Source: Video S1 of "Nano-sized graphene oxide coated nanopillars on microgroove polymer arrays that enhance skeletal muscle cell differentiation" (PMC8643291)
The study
The authors make culture surfaces from the silicone polymer PDMS, either flat (bare) or moulded with 20 µm-wide microgrooves, nanopillars or both, with or without a graphene oxide coating. They grow the mouse myoblast line C2C12 on them and compare cell adhesion, shape, alignment and differentiation into skeletal muscle cells.

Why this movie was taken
It belongs to the differentiation experiment and shows the bare PDMS substrate, without pattern or graphene oxide, which is the comparison condition. Cells were grown for 3 days in growth medium, then switched to differentiation medium with 2% horse serum for up to 10 days; the day filmed is not stated. Single panel, transmitted-light view that appears to be brightfield, with no fluorescent marker; the blue-grey tint is not a stain. The movie plays at 8x speed; frame interval and total real duration are not stated. No clock or scale bar is visible in the first and last frames.

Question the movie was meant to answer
How do C2C12 cells on bare PDMS behave over time during muscle differentiation culture?

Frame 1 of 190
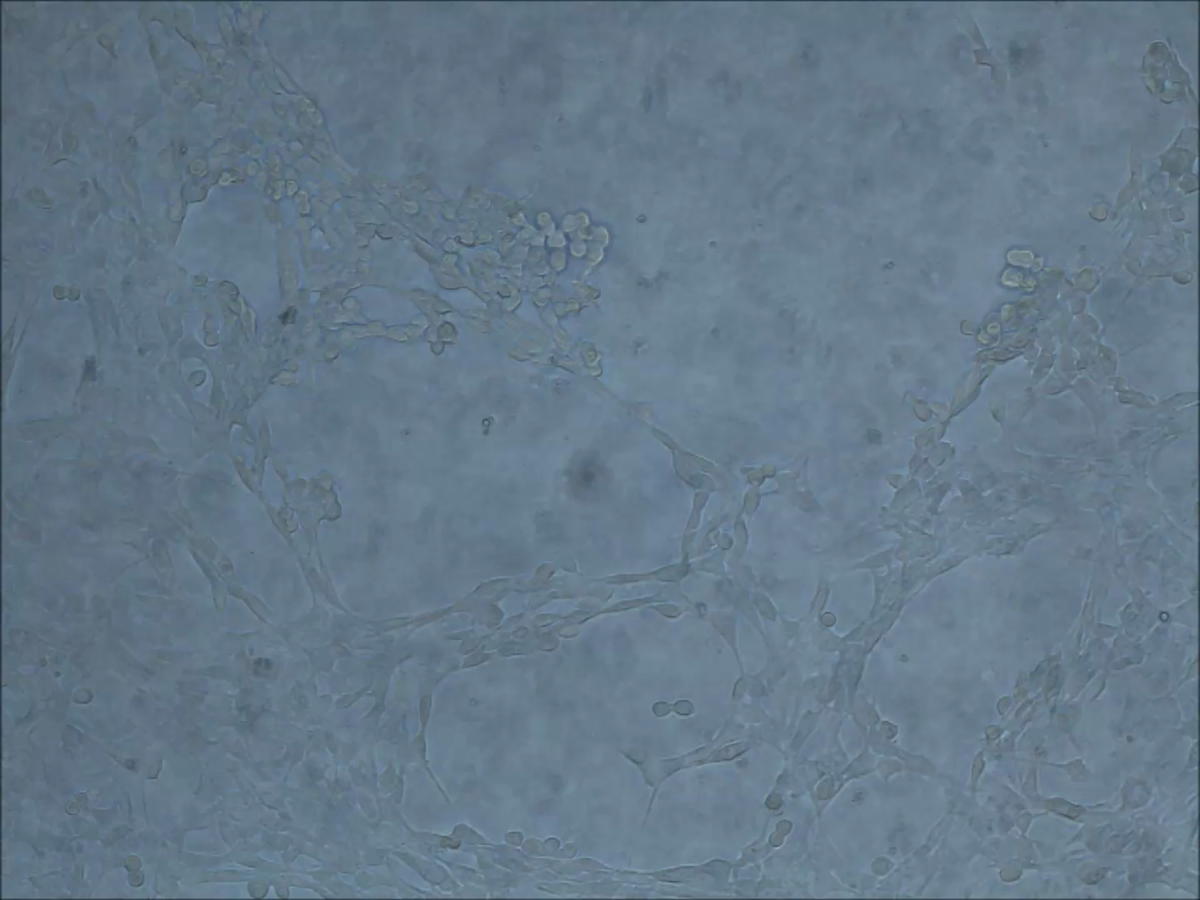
C2C12 myoblasts are mononucleated muscle precursors that grip their surface through integrins bound to adsorbed matrix proteins. When serum is reduced they normally leave the cell cycle, switch on myogenin, line up, fuse into multinucleated myotubes and build sarcomeres that may eventually twitch. Each step depends on anchorage and on contact between neighbours. Bare PDMS is hydrophobic and generally holds adhesive proteins poorly, and this flat sheet offers no groove to set a direction, so the movie asks how far the cells get without those cues.

Here the cells have not formed an even, aligned layer. They hold to one another in a network of cords around large cell-free areas, with spindle-shaped cells joined end to end along the strands and flatter, denser sheets at the margins. Cell-cell adhesion and actomyosin tension, pulling against weak anchorage, probably gathered them this way, although patchy seeding or earlier detachment would leave similar gaps. Rounded cells pile into grape-like clusters on the strands, which fits poor spreading; some could be dividing or dying. The longest strands could include early myotubes, but without visible nuclei or a myosin label they may equally be chains of unfused cells. One frame cannot show whether anything contracts.

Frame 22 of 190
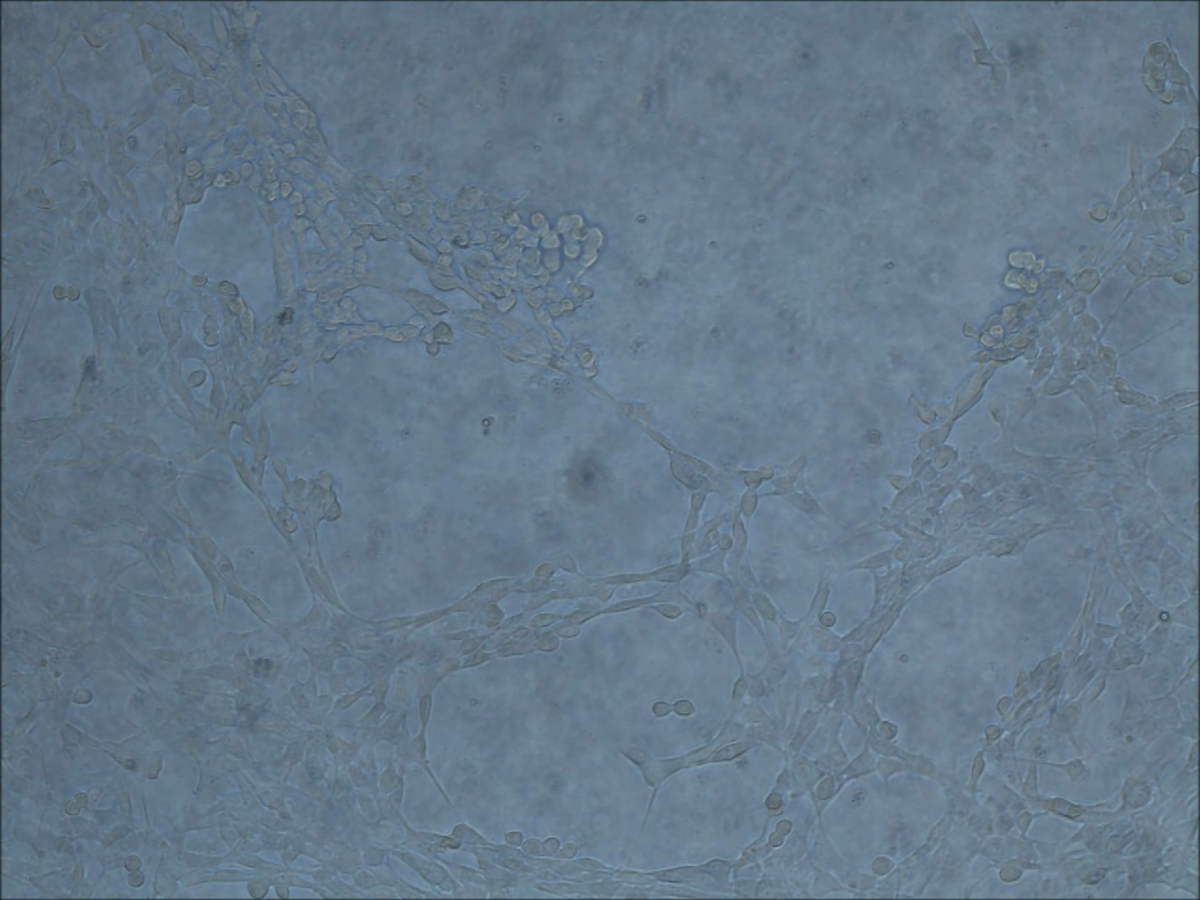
The network keeps its layout, but the whole dense sheet beside the large upper gap is already sliding away from that gap. The grape-like cluster, the sheet behind it and its far edge all move together by about a third of a rounded-cell diameter, so this is one connected layer being drawn back and not a cluster being pulled into a stationary sheet. The clump and cord on the other side of the gap retreat the opposite way by a smaller amount. Debris between them stays put, which rules out stage drift. The displacement builds gradually and does not reverse, which fits sustained actomyosin tension in weakly held layers better than a twitch, although fluid could also push loose cells.

The thin strand's end at the sheet moves before the triangular cell at the central junction does, so the junction is probably still held by its own adhesions and loaded through the strand. The isolated pair of rounded cells stays joined and unchanged, neither separating nor spreading, so it remains unclear whether it is a recent division. I see no fusion or rhythmic shortening.

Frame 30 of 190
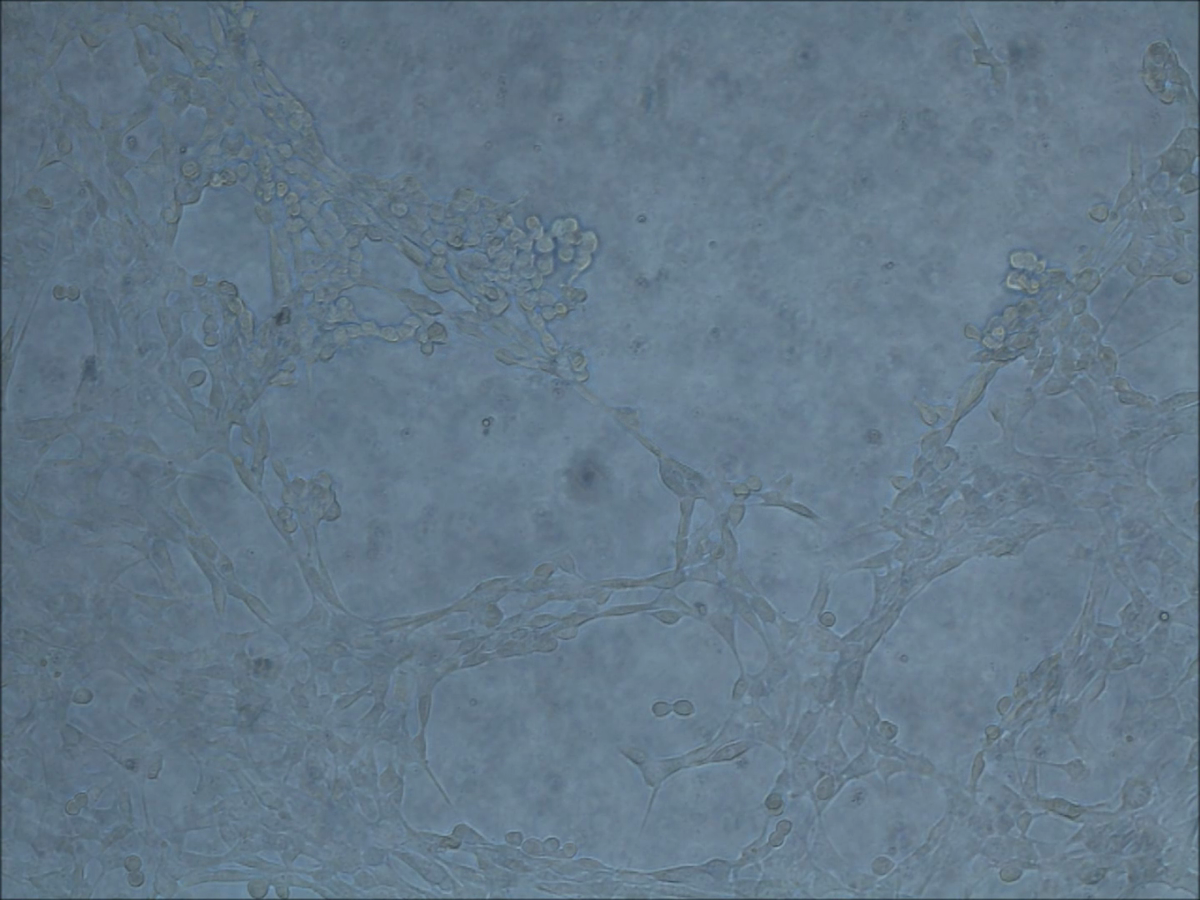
Tension in the network has now reached the central junction, which gives way and shifts as a connected unit. The triangular cell, the thin strand above it and the knot of cells at the strand's upper end all move the same way, into the cell-free area enclosed by the lower cord, while nearby debris stays put. The junction speeds up sharply in the last few frames, moving about half a rounded-cell diameter, as if adhesions under it had slipped; the sheet itself quickens much less. The motion does not reverse, so a twitch is unlikely. The pull runs partly sideways to the thin strand, so the lower cord and its short connecting strand probably pull too.

On the junction's far side, a flat cell narrows within a few frames into a slender spindle with a sharper outline, while its neighbour's upward projection shortens but stays visible. The flat cell has probably lost part of its weak hold on the PDMS and been drawn out, although refocusing could sharpen its edge. The thin strand keeps its length, so its contacts hold. The middle of the lower cord hardly moves, and only its end beneath the junction follows.

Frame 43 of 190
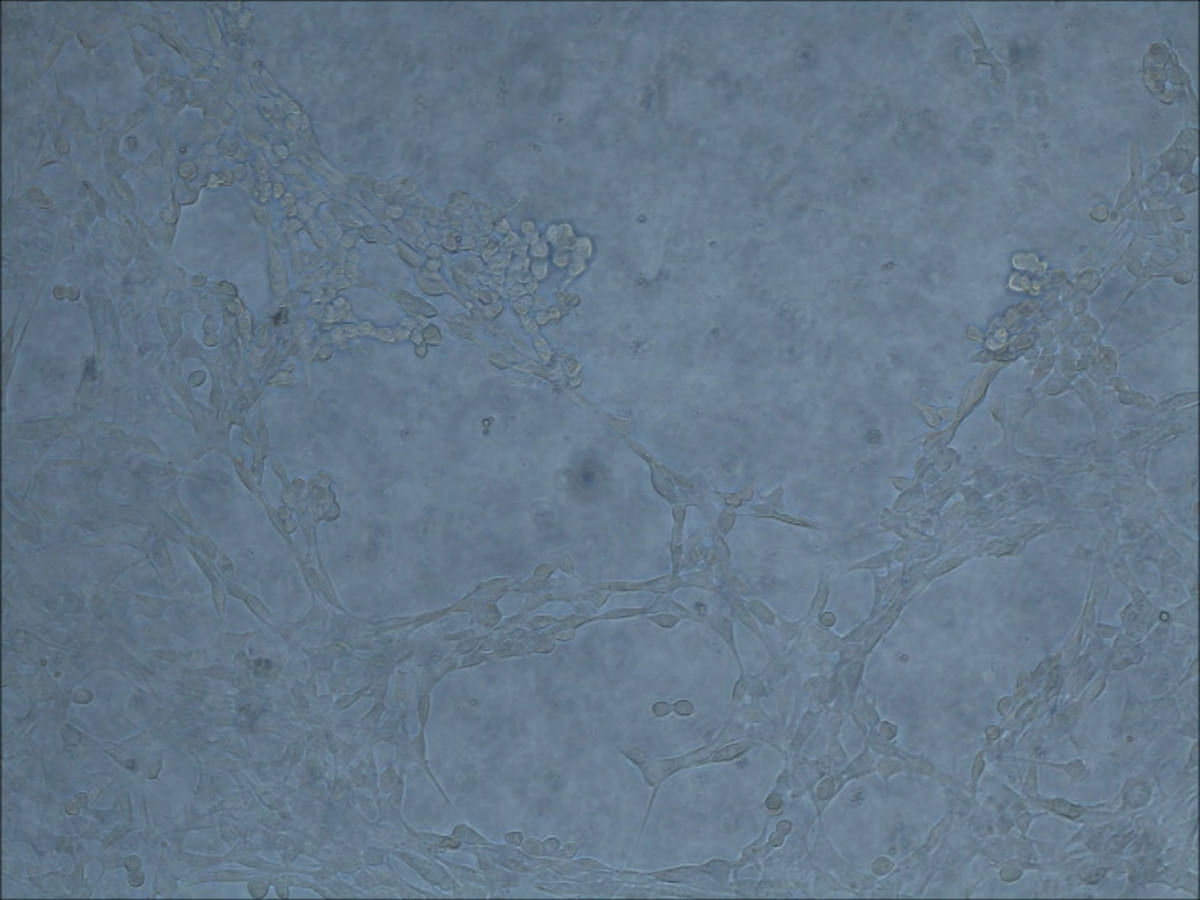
The junction goes on yielding, but it is now slowing down. The triangular cell, the thin strand above it and the short vertical strand below move on together toward the open area enclosed by the lower cord, quickly at first and less and less toward the end, and they do not spring back. This decay is what a tense cord would do after adhesions slip: it shortens until the remaining adhesions carry the load again. It does not look like a twitch, which should relax. A pause near the start is a repeat of one image and says nothing about the cells.

The grape-like cluster and the knot follow the same course, speeding up and slowing with the junction, so the upper sheet, strand and junction behave as one mechanical unit. The middle of the lower cord still barely moves.

On the junction's far side, the slender spindle stays stretched and its fine far tip trails toward the cord behind it, while the neighbouring cell's pointed upward projection becomes taller and better defined. That projection could be extending actively or tilting as the cell is pulled. The thin strand is continuous, and I see no fusion.

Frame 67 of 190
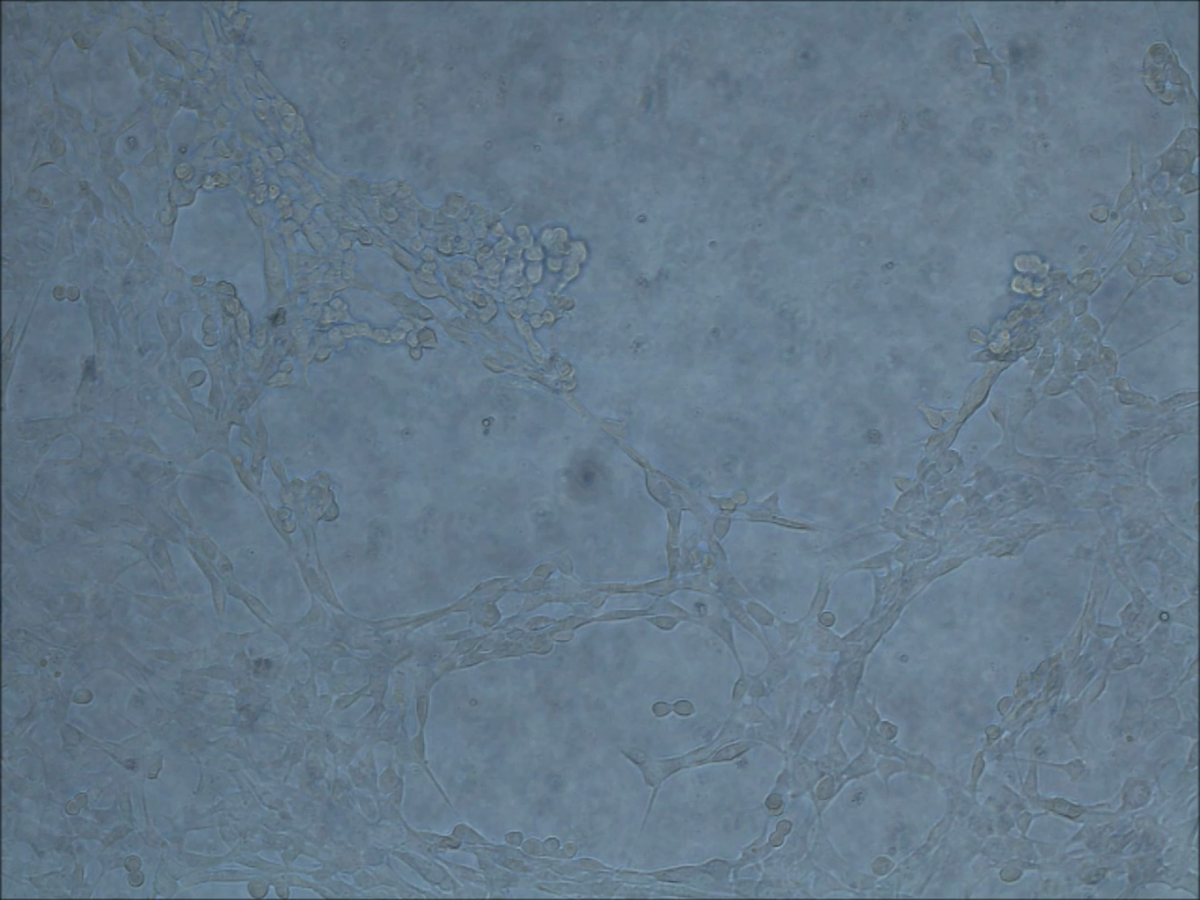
The cord network goes on contracting slowly, with the junction creeping at a falling rate. The triangular cell and the short vertical strand beneath it advance by about a third of a rounded-cell diameter into the area enclosed by the lower cord and do not rebound, while debris inside that area stays put. This fits sustained actomyosin tension on adhesions that keep yielding, so the earlier fast shift looks like an isolated slip and not part of a repeated contraction.

The upper sheet moves with it. The grape-like cluster and the knot of cells anchoring the thin strand each shift by a similar amount, and more in the first half of the interval than in the second. The distance between knot and triangular cell does not change, so the strand is carried along like a cable under steady load and is neither shortening nor stretching. Across the upper gap, the opposite clump keeps retreating slowly the other way. The isolated pair remains rounded and joined, and neither fusion nor rhythmic twitching is visible.

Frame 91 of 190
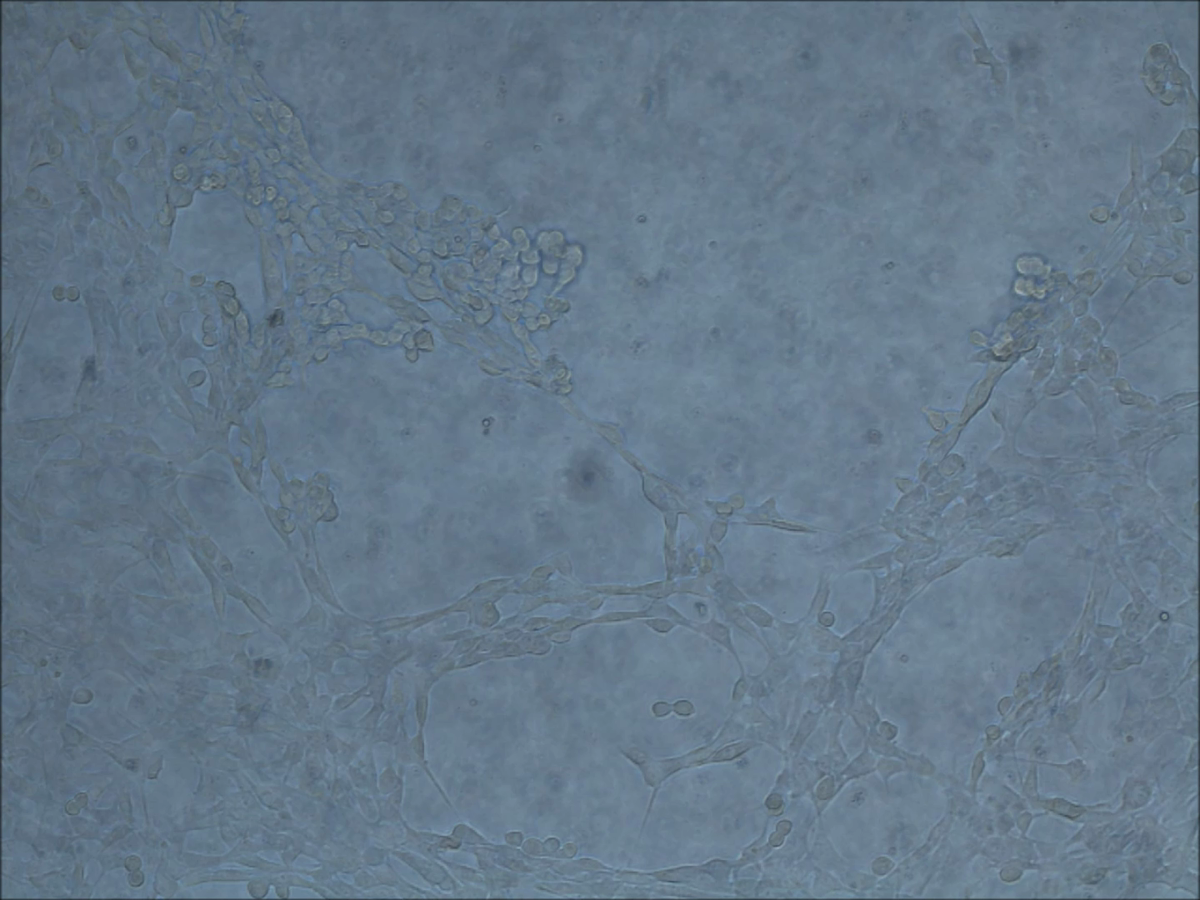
The network keeps contracting slowly, with cells on both sides of the large upper gap still being drawn back in opposite directions. The grape-like cluster retreats by about a quarter of a rounded-cell diameter along with the sheet behind it, while the rounded clump on the opposite cord shifts half as far the other way. Debris between them stays put, so each layer is probably under its own tension and the two pull the gap wider.

The knot, the thin strand and the triangular cell creep together into the area enclosed by the lower cord, without a step or rebound. The strand keeps almost the same length, so it transmits the load without visibly giving. The middle of the lower cord again barely moves, while its end beneath the junction is drawn along slightly, which suggests that the middle is still held by its own adhesions. The isolated pair remains rounded and joined, and I see neither fusion nor twitching.

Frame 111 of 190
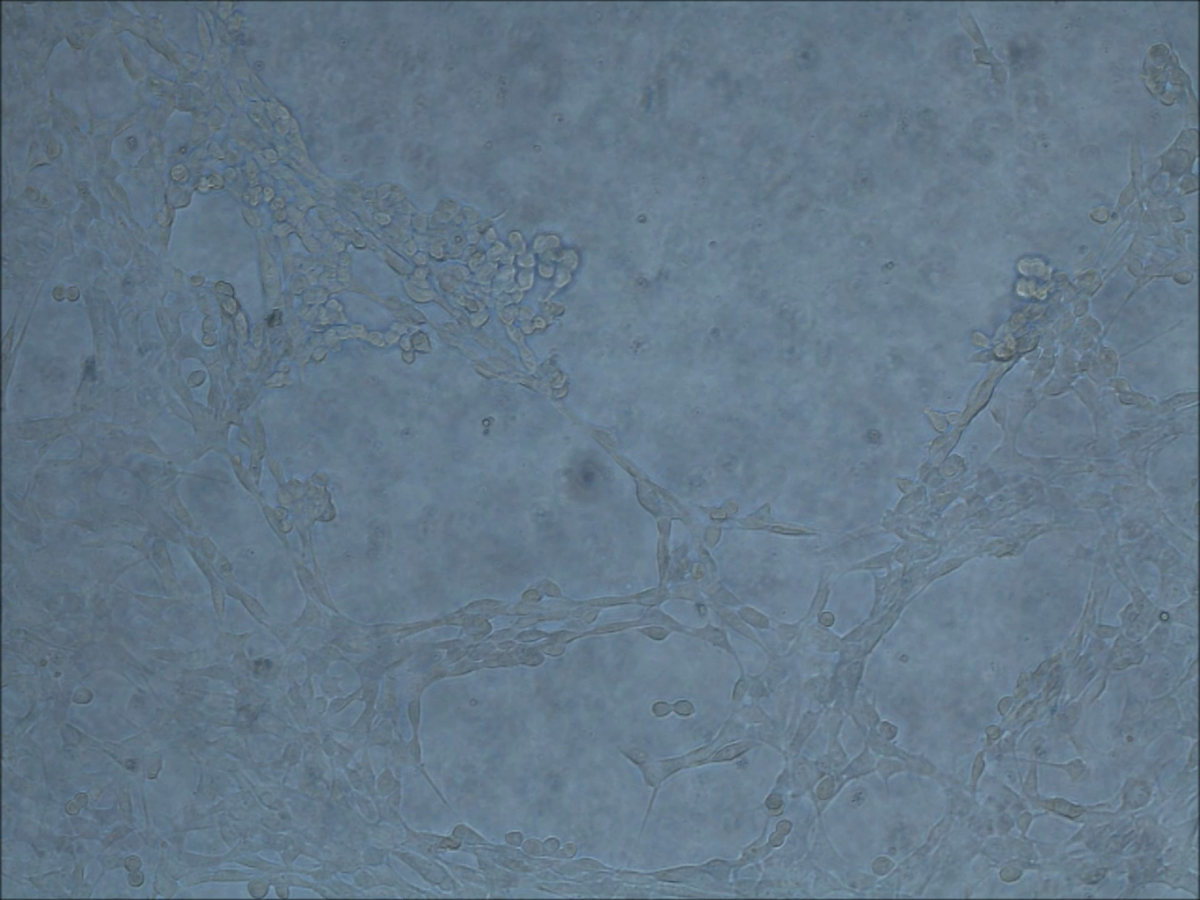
The lower cord, whose middle had barely moved and which I took to be firmly anchored, now yields. Its middle is displaced away from the upper sheet, toward the open area with the isolated pair. The upper strand moves about twice as far as the lower one, so the two come closer together and the cord's bend flattens. The cord's end and the edge of the lower sheet it joins are drawn back too, by a smaller amount, while debris nearby holds position. A curved cord held by adhesions would straighten like this when they peel under tension, with the lower sheet probably pulling.

The triangular cell and the short vertical strand follow in the same direction, creeping at first and then shifting most clearly near the end. A late shift with no recovery yet seen cannot separate slippage from a contraction. The far-side cell's upward projection becomes lower, which fits stretching, though refocusing could contribute.

The knot above the thin strand is carried the same way as the junction, and the strand remains continuous at the same length, so cell-cell contacts still transmit load. The closer strands are not evidence of fusion, and the isolated pair is unchanged.

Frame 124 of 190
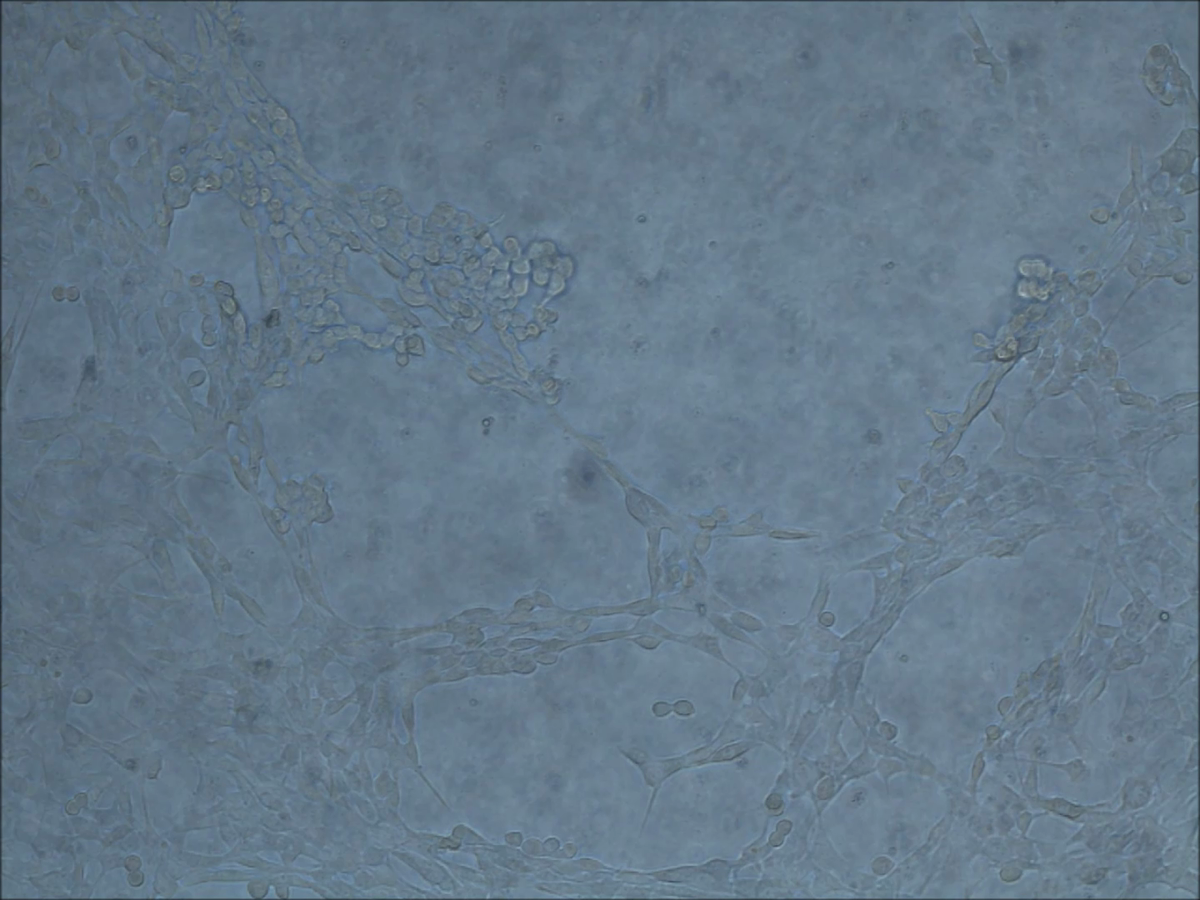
The junction and the cord beneath it keep giving way, and together they move further than at any time since the first slip. The triangular cell and its short vertical strand advance toward the lower cord and into the enclosed area, fastest at first and slowing toward the end, and nearby debris stays put. The middle of the cord does not recover its earlier late displacement but moves on by about another half of a rounded-cell diameter, both strands together. That weakens a brief contraction as the cause and favours adhesions that peeled, with sustained actomyosin tension then drawing the cells toward a new balance.

The knot and the grape-like cluster at the upper sheet's edge follow in the same direction. The thin strand is faint beside the knot but keeps its length, so its contacts probably still carry load. On the junction's far side, the slender spindle cell stays nearly in place, as if it still grips the PDMS, while the neighbouring cell with the upward projection and the rounded cells beyond it are drawn toward the junction. The link between them is therefore being stretched. The isolated pair is unchanged, and I see neither fusion nor rhythmic twitching.

